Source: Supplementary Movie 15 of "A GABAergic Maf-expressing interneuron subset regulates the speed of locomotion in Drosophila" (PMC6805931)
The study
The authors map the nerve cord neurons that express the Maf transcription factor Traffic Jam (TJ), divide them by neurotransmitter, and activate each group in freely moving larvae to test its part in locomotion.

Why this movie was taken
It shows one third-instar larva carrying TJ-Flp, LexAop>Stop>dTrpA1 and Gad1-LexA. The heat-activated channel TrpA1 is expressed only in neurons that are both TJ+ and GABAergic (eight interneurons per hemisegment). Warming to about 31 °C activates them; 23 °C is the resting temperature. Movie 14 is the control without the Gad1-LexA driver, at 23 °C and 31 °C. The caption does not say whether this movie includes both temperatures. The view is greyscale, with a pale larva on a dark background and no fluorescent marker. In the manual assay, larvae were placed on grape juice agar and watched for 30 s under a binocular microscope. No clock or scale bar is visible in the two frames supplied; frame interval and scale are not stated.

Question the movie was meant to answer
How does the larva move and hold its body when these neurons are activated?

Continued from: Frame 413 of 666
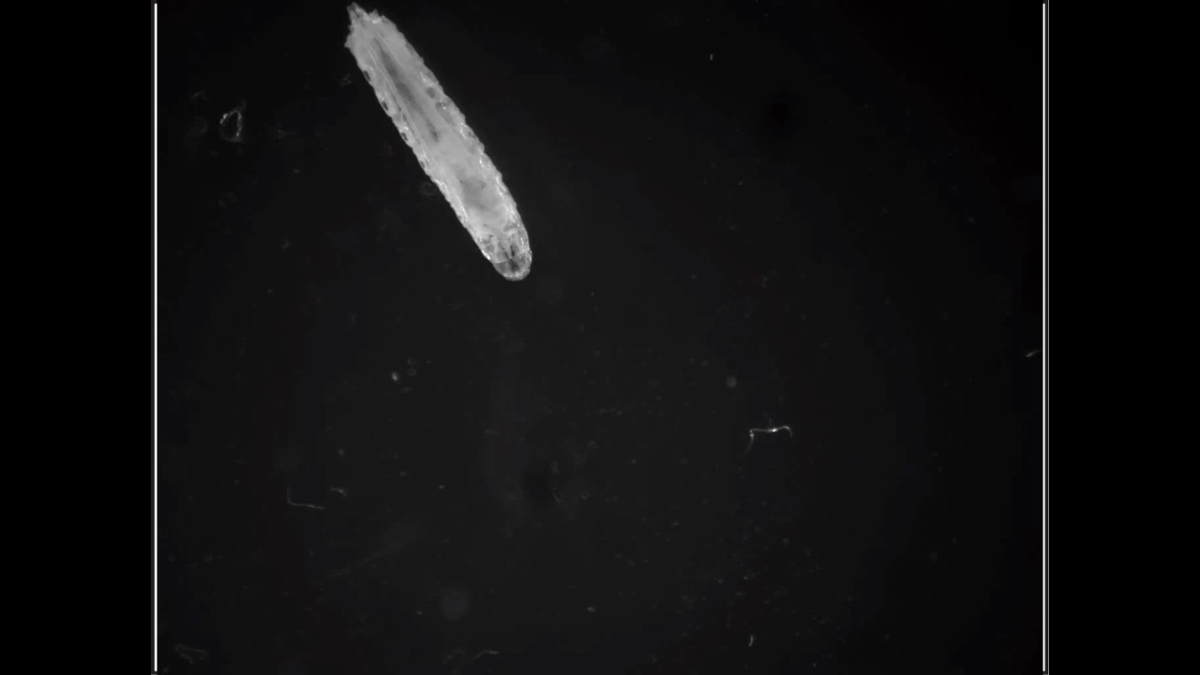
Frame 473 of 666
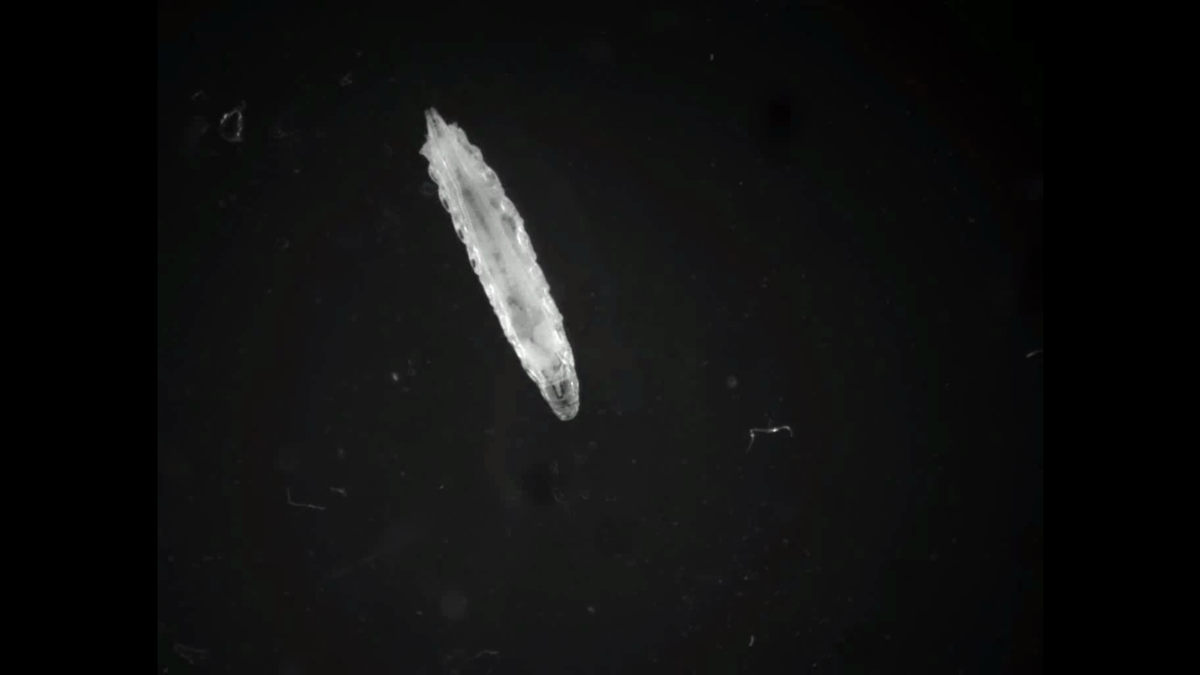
At 31 °C the larva still crawls forward, so the blunt head and straight body in my last note were a phase of a stride, not a persistent posture. The head first pushes out from blunt to a narrow cone with the tail almost still, and the tail then makes a large, abrupt step. Both ends pause, the head turning blunt, before the head again pushes out alone and a second tail step follows about 25 frames after the first. After another pause the head extends once more ahead of a slower tail. Overall the larva covers about two-fifths of a body length.

When the tail steps up, the last segments are folded and the spiracles project, which fits posterior contraction starting a wave; the head extends when the front segments release. The head now starts forward some eight frames before the tail, whereas at 23 °C the two ends started almost together. The body stays nearly straight, with only a slight change of heading and no head sweeps.

If TrpA1 is driving the TJ+ GABAergic interneurons, their output has not paralysed the larva or blocked waves, but it may be delaying the start of each new wave at the tail.

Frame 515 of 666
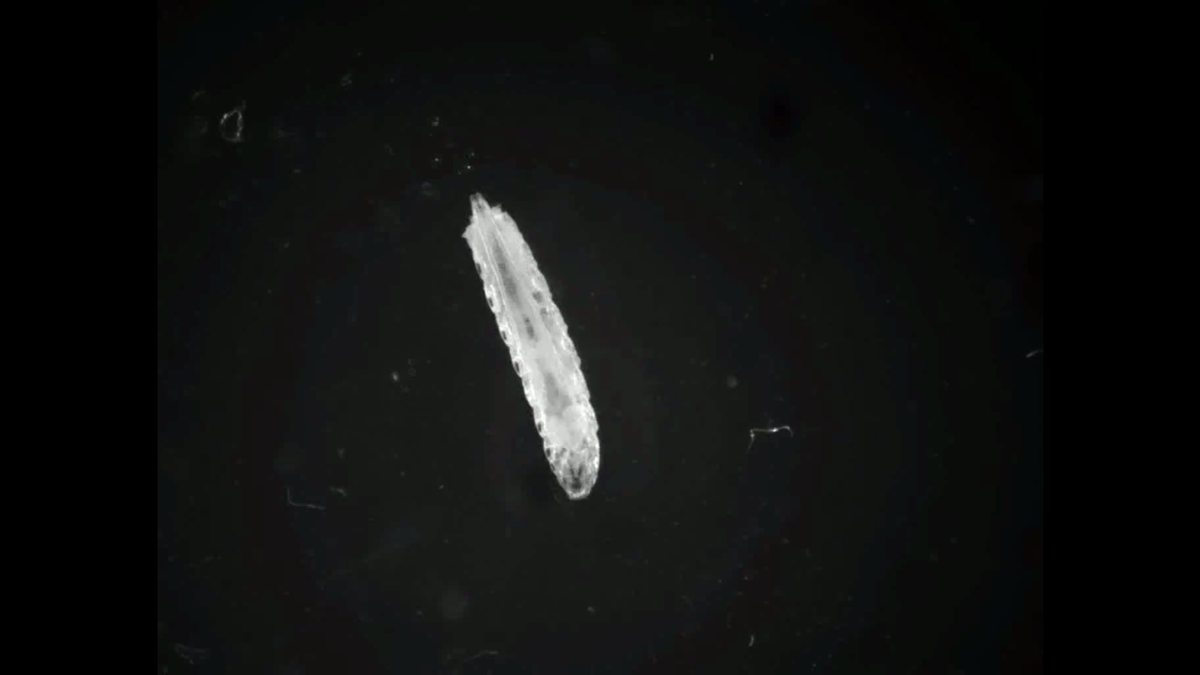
At 31 °C the larva completes two more forward strides, so full waves still pass along the body despite the heat meant to activate the TJ+ GABAergic interneurons. The tail steps up quickly, then nearly stops while the front half folds and broadens and the head narrows. The head pushes out with the tail planted, and the tail waits about eight frames before its next abrupt step. In the current frame it has stopped again behind a blunt head. The body shortens and recovers by under a tenth of its length, advances by a quarter to a third, and changes heading slightly without curling, rolling or large sweeps.

The two tail steps are about 27 frames apart, no faster than at 23 °C, although the control larva in Movie 14 shortens its interval by two-fifths when warmed and keeps head and tail stepping together. This larva therefore lacks the expected quickening, and the extra time lies between head extension and tail contraction. In other work, crawling speed depends strongly on this interwave phase, whose duration is set by two GABAergic interneuron types (PMC10409504). Prolonged GABA release from the TJ+ cells could lengthen it, though one larva per genotype cannot prove this.

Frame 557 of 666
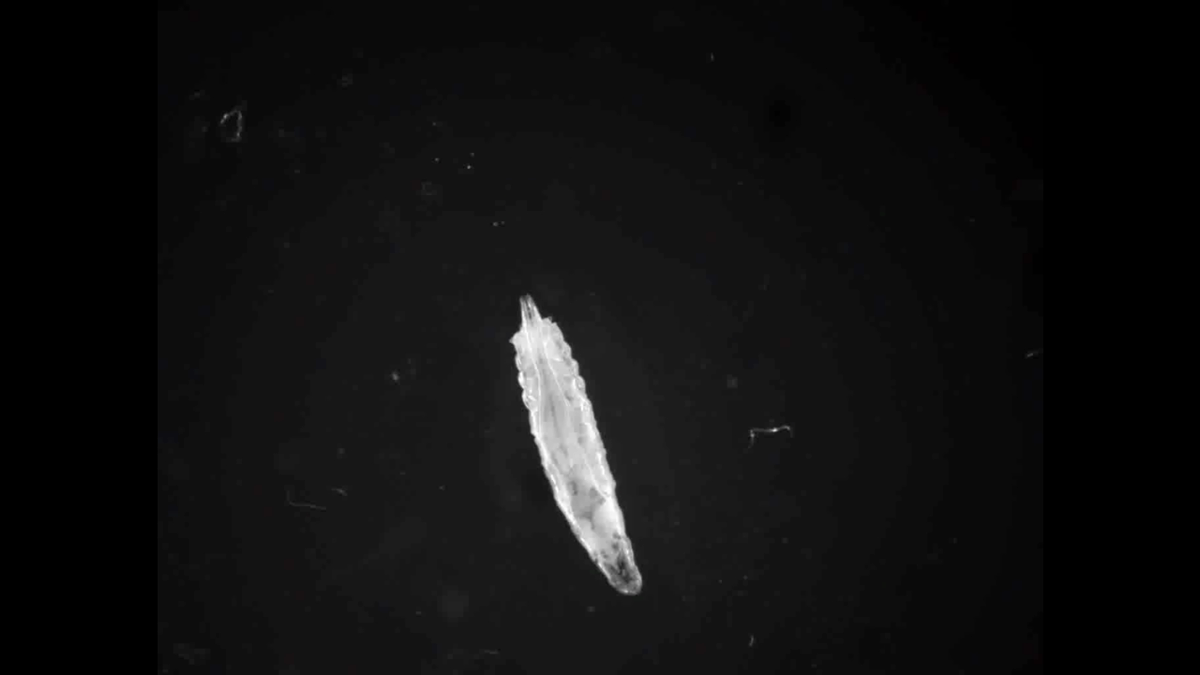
At 31 °C the larva keeps passing forward waves and advances about a third of a body length. The head first pushes out from blunt to a cone with the tail planted. The tail then steps up with its flanks folded. Folding and broadening reach the front half as the head slows, and both ends almost stop with the head blunt again. The head extends once more, about ten frames before the tail makes another quick step. In the current frame the last segments are crowded and the tracheal trunks bowed, while the front is smooth and narrow, so contraction has probably restarted at the tail after the front relaxed.

With that second extension the head tip bends slightly to the animal's left, if the trunks are dorsal. This is a small steering adjustment, without curling or rolling.

Body length still varies by just under a tenth, and the tail steps are about 28 frames apart. If TrpA1 is driving the TJ+ GABAergic interneurons, their untimed GABA release has not disrupted the order of segments within a wave. The repeated wait between head extension and tail contraction strengthens the reading that the next wave starts late.

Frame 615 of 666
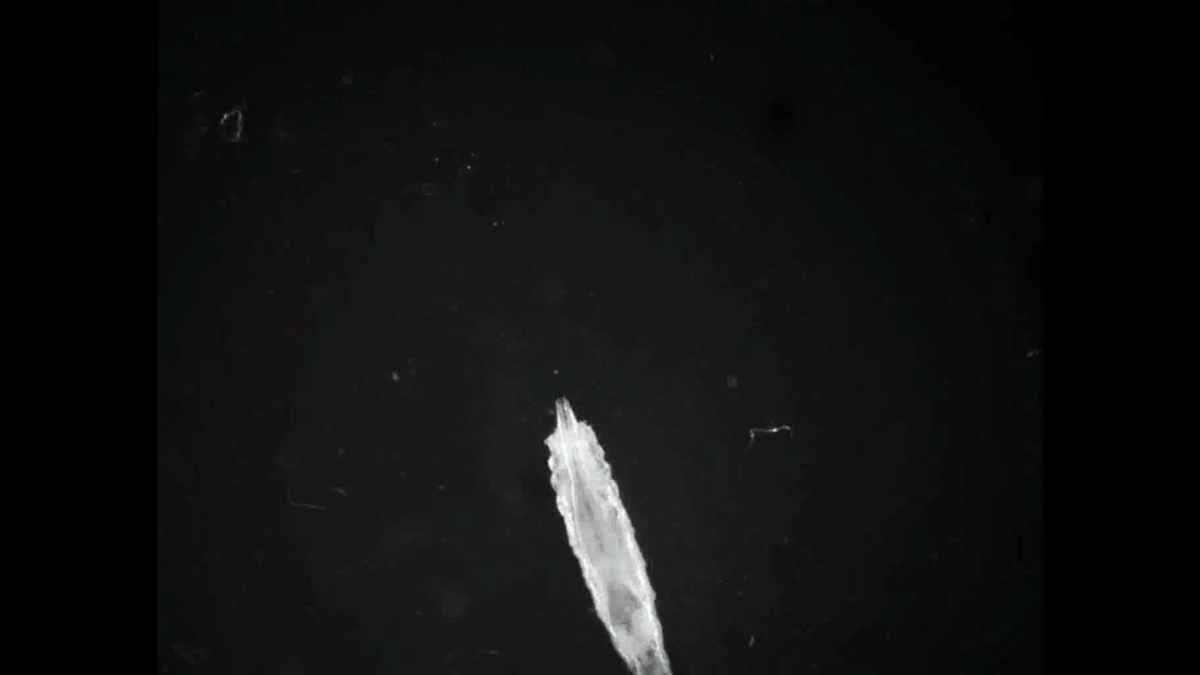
At 31 °C the larva completes two more forward waves and crawls partly out of view, advancing its tail by about a third of a body length. In each stride, folding starts in the posterior segments and shifts to mid-body while the tail barely moves. The head then pushes out as a cone, probably as the front segments release, and only later does the tail make a quick step, with the rear flanks folded again. Between strides both ends almost stop and the head is briefly broad and blunt. The current rear folding suggests that another wave has begun.

The head tip tilts slightly to the animal's right in the first stride, then back to the left (if the trunks are dorsal), without curling or rolling. Both sides can therefore still shorten and release.

The two tail steps are about 30 frames apart, slightly longer than the 24 to 28 of the previous warm strides; one interval, known to about three frames, is not enough to call this progressive slowing. If the TJ+ GABAergic interneurons are activated, their GABA release still spares wave order and left-right balance, while each new wave again starts well after the head has extended. With the head now out of view, this last wave cannot be followed to its end.

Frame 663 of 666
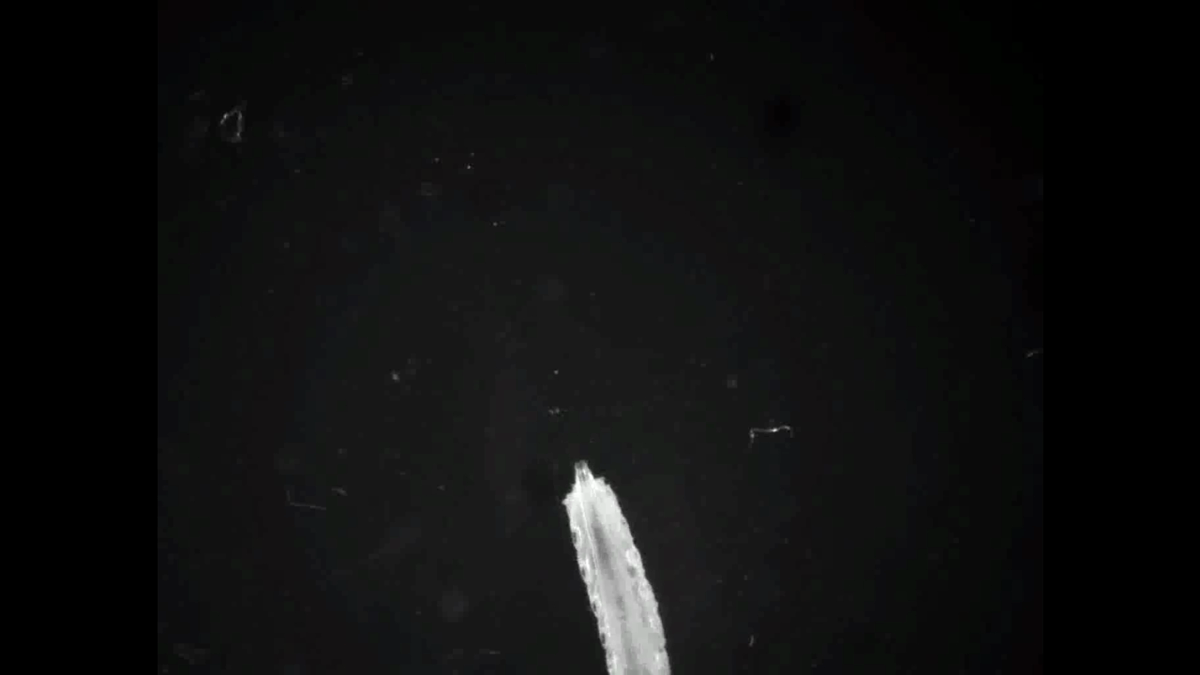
The larva is still passing forward waves at 31 °C. The rear folding in my last note was indeed part of an advancing wave: the posterior flanks smooth out as those segments relax, and folds appear further forward while the tail nearly stops. The tail then stays planted for about 25 frames with the rear segments lengthened. Folds crowd the rear again with the posterior spiracles projecting, and the tail makes one quick step, as expected when the last segments shorten to begin a stride. In the current frame the tail has slowed and folding has again moved forward.

This step comes about 34 frames after the last, the longest interval of the warm section, so rhythmic drive to the posterior muscles persists but with a long wait between waves. Both flanks fold together, with no roll or sharp bend in view. The front is out of view, so neither wave can be followed to the head.

Across the warm section, if the TJ+ GABAergic interneurons are activated, their output spares wave order and left-right balance. What changes is timing: the tail is planted for longer in each cycle than at 23 °C, and stepping does not quicken with heat as it does in the Movie 14 control.

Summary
The larva crawls by passing contraction from tail to head. Ventral nerve cord interneurons time the motor neurons, and the fluid-filled body probably helps push out relaxed segments. In the first section, which a title card gives as 23 °C (frames 73–323), forward strides recur about every 25 frames, head and tail step forward nearly together, and a posterior bend straightens (73–211). The front segments then turn aside, and with the tail nearly planted the head sweeps to one side and back (211–271). The last sweep becomes a new heading, and a wave restarts at the tail (271–305) and reaches the head (305–323).

A second title card (339) announces 31 °C. Warming should open TrpA1 and drive untimed GABA release from the TJ+ GABAergic interneurons, although neither is visible here. From 413 to 663 the larva still makes repeated forward strides with a nearly straight body. Its timing differs: the head extends while the tail stays planted, and the tail follows about 8–11 frames later in an abrupt step. The front leaves view at about 599, but rhythmic tail steps continue.

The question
At 31 °C the larva crawls forward in an almost straight posture, without paralysis, lasting contraction, curling or rolling. Waves still travel in order and both sides shorten together.

It does not speed up with heat. Tail steps come every 24–34 frames (about 25 at 23 °C), stride length stays near a sixth of a body length, and mean speed is unchanged or slightly lower. The Movie 14 control, without the Gad1 driver, shortens its step interval from 21 to 13 frames on warming and crawls about 1.6 times as fast. These are comparisons within each movie, whose two sections repeat images at the same rate. Activation therefore probably slows crawling relative to heated controls, but this rests on one warm clip per genotype, with no clock, and TrpA1 activation itself is not shown.

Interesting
1. The lost speed seems to lie between waves. From tail step to next head push takes about 17 frames when warm against 23 at baseline, so this part still quickens with heat, as in the control (14 against 21). The wait from head push to tail step instead grows from about 1 frame to about 9, while in the control it stays near zero. In other work, GABAergic interneurons A26f and A31c set this interwave phase by controlling the transverse muscles (PMC10409504); TJ+ GABAergic cells could act on the same pause. Moderate confidence in the timing, low in the mechanism. Measure both phases in many larvae with known timing, and silence the same neurons.

2. Large head sweeps appear only in the baseline section (211–305). Activated neurons might favour straight runs, but the Movie 14 control shows no large sweep at either temperature, so their absence from a short clip says little. Low confidence. Count sweeps and turns in many larvae.

3. At baseline, a wave starts and travels while the posterior body is still bent (305–323). The circuit may therefore pass a wave while its two sides are unequally shortened. Moderate confidence that the two coincide, low for the mechanism, since the bend could be passive. Image calcium in left and right muscles during turns.

